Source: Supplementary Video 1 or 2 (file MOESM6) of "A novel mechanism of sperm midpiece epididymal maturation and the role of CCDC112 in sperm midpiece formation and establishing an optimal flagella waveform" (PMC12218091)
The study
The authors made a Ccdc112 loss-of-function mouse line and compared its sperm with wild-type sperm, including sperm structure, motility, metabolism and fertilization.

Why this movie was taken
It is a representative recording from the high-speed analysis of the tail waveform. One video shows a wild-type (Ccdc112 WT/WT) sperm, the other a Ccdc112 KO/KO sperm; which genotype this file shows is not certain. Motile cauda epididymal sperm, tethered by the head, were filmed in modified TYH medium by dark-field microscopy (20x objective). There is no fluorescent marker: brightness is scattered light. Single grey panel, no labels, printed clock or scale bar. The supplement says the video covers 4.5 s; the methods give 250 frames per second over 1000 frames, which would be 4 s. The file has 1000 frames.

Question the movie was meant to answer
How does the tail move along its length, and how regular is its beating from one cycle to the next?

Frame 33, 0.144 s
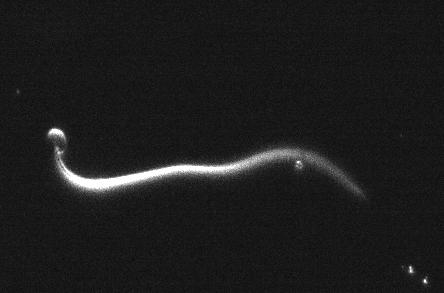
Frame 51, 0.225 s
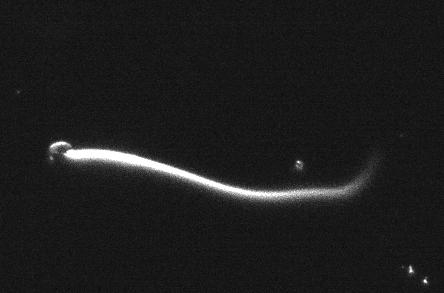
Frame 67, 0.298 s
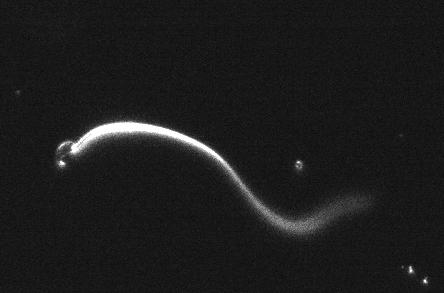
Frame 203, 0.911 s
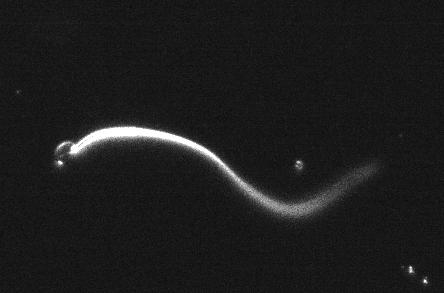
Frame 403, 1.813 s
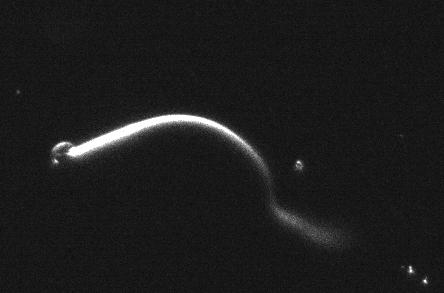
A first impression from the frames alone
Bends on the two sides seem to have different origins: the compact direction restarts in mid-tail, while the opposite direction spreads from the neck. Seen: at 1.668 and 2.313 s the neck is still bent, the stretch beyond is almost straight, and a second bend of the same direction already sits in mid-tail. The opposite bend instead extends continuously from the neck (for example 0.298, 0.911 and 3.598 s). The strong neck curvature is confined to roughly the first sixth of the visible tail. Established: the mouse midpiece is about that fraction of the tail and ends at the annulus, where mitochondrial sheath gives way to fibrous sheath. Inference: sliding in one direction may be transmitted past this structural change with little bending, or may be initiated again in the principal piece, so the tail would have a direction-dependent second bend-initiation zone.

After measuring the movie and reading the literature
One-sided straight stretch: constant tail bias hides wave
In one beating mouse sperm, bends toward one side seem to vanish just behind the midpiece and restart further out, but in 13 of 13 beats the wave is still passing through that stretch, hidden on one side by a steady opposite curve of the tail, a kind of bias already published for tethered mouse sperm.

Two limits first. The annulus is unmarked and nothing was perturbed, so where force is generated cannot be tested here. And phase continuity, the obvious test of a restart, turned out not to discriminate: a control with one half-wave deleted keeps its phase advance in 13 of 13 cycles.

A mouse sperm tethered by its head beats with strong compact-side bends at the neck. Beyond the midpiece these give way to a straight stretch and reappear in mid-tail, whereas opposite bends run on unbroken. That appearance is real in this cell. With the centreline tracked in 500 frames, compact-side curvature falls below 2e-3 rad/px within the stretch in 12 of 13 cycles, while the opposite bend persists in 13 of 13. The edges of the stretch vary from beat to beat.

The proposed second origin is not supported. The tail has a time-averaged curvature that reverses just beyond the neck bend and equals 0.84-0.86 of the wave amplitude at 110-130 px. With it removed, a compact half-wave is present throughout the stretch in 13 of 13 cycles, against 0 of 13 in the blocked control, and the two half-waves are of similar size (ratio 0.66-1.50, control 0.34-0.67). The mean shape plus one symmetric sinusoid reproduces the gap, 90-146 px against 86-146, and explains 76-83% of held-out cycles.

Several measurements sit less well. Single-cycle second harmonics overlap the control (median 0.24 against 0.47), phase steps back in 2 of 13 cycles, and held-out compact peaks in the gap exceed the prediction. The inner edge has more second harmonic, 0.22-0.34. Neck-bend size does not predict the distal bend.

The other movie, probably the knockout (inference), shows the layout mirrored, but a gap in only 1 of 14 cycles. There the compact half-wave is the smaller in 11 of 13 cycles and the simple model fits below its ceiling, so sided damping remains possible in that cell.

Figure 4C of the paper plots the same gap in a wild-type kymograph without comment. The methods paper for this assay already reported, for most of its samples, a mean curvature that reverses between midpiece and principal piece. What is left is a small corollary in one cell: here the bias nearly cancels one half-wave. The cause of the bias is untested.

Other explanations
(1) Direction-dependent second bend-initiation zone: 5% as an independent origin. Against: the compact half-wave is present in the gap in 13/13 cycles. It needs live annulus labelling and dynein/septin perturbation, which cannot be run here; a zone perfectly entrained by the neck cannot be excluded by kinematics.
(2) Direction-dependent damping without restart: 6% in the main movie (half-wave ratio 0.66-1.50, no consistent deficit), but it is a live possibility in MOESM8, where the compact half-wave is the smaller in 11 of 13 cycles (0.45-1.06), a2/a1 is 0.44-0.46 and held-out R2 (0.68-0.84) is well below its ceiling (0.88-0.94). The static-bias account is therefore incomplete for that cell.
(3) Out-of-plane bending or tracking artefact: 4%. Width 7-9 px through s=90-200, defocus only beyond about 220; noise 0.5-0.7 against a 4 oscillation. 3D tracking not available.
(4) CCDC112 phenotype: unlikely. The main movie has a flexible midpiece; MOESM8 has a stiff one with a notched sheath, so it is probably the KO (inference). Both show the one-sided layout, but with one cell each no genotype claim is possible.

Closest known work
Nearest: PMC8159377 (opened; eLife 2021, same tethered-mouse-sperm assay, cited as the method). It reports that for most WT and KO samples the time-averaged shape is concave anti-hook in the midpiece and concave pro-hook in the principal piece, that the bias 'is not uniform across the flagellum', and treats the beat as periodic about this mean shape. Same: a mean curvature that reverses just beyond the midpiece. Left as new: only that in this cell the bias nearly equals the wave amplitude, so one half-wave looks straight; a corollary, not a new phenomenon. Hook side could not be read here.
PMC4924999 (opened; Chlamydomonas): static plus fundamental mode describes an asymmetric beat; static curvature there nearly constant along the length.
PMC5680276 (opened; tethered human sperm): second harmonic outweighs mean curvature; closer to MOESM8.
PMC10061002 (opened; Ciona): initial bends form at the base; calaxin affects the reverse bend.
PMC4354980, PMC6023239 (abstract openings only): asymmetric mouse beats, out-of-plane waves.

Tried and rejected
Single-process tracking gave no output; rerun in parallel. Phase slips (0 in the main movie, 1 frame in MOESM8 at s=190; net phase drift up to 0.56 cycle in MOESM8) were first offered as evidence against a restart; demoted, because the blocked control keeps its phase too. Size inheritance: none found, n=13, uninformative. Period inheritance in the main movie: r 0.63 (p 0.04) at s=130, 0.53 (p 0.09) at s=190, but a lag-1 value of 0.58 (p 0.08) is as large, so not convincing; MOESM8 r 0.85 and 0.87. MOESM8 cross-correlations beyond s=170 failed (missing tip). In MOESM8 the blocked control still passes the 3x-noise half-wave test (13 of 13), so that test is not informative there; only the half-wave ratio separates it (0.45-1.06 against 0.30-0.39). Hook side unreadable.

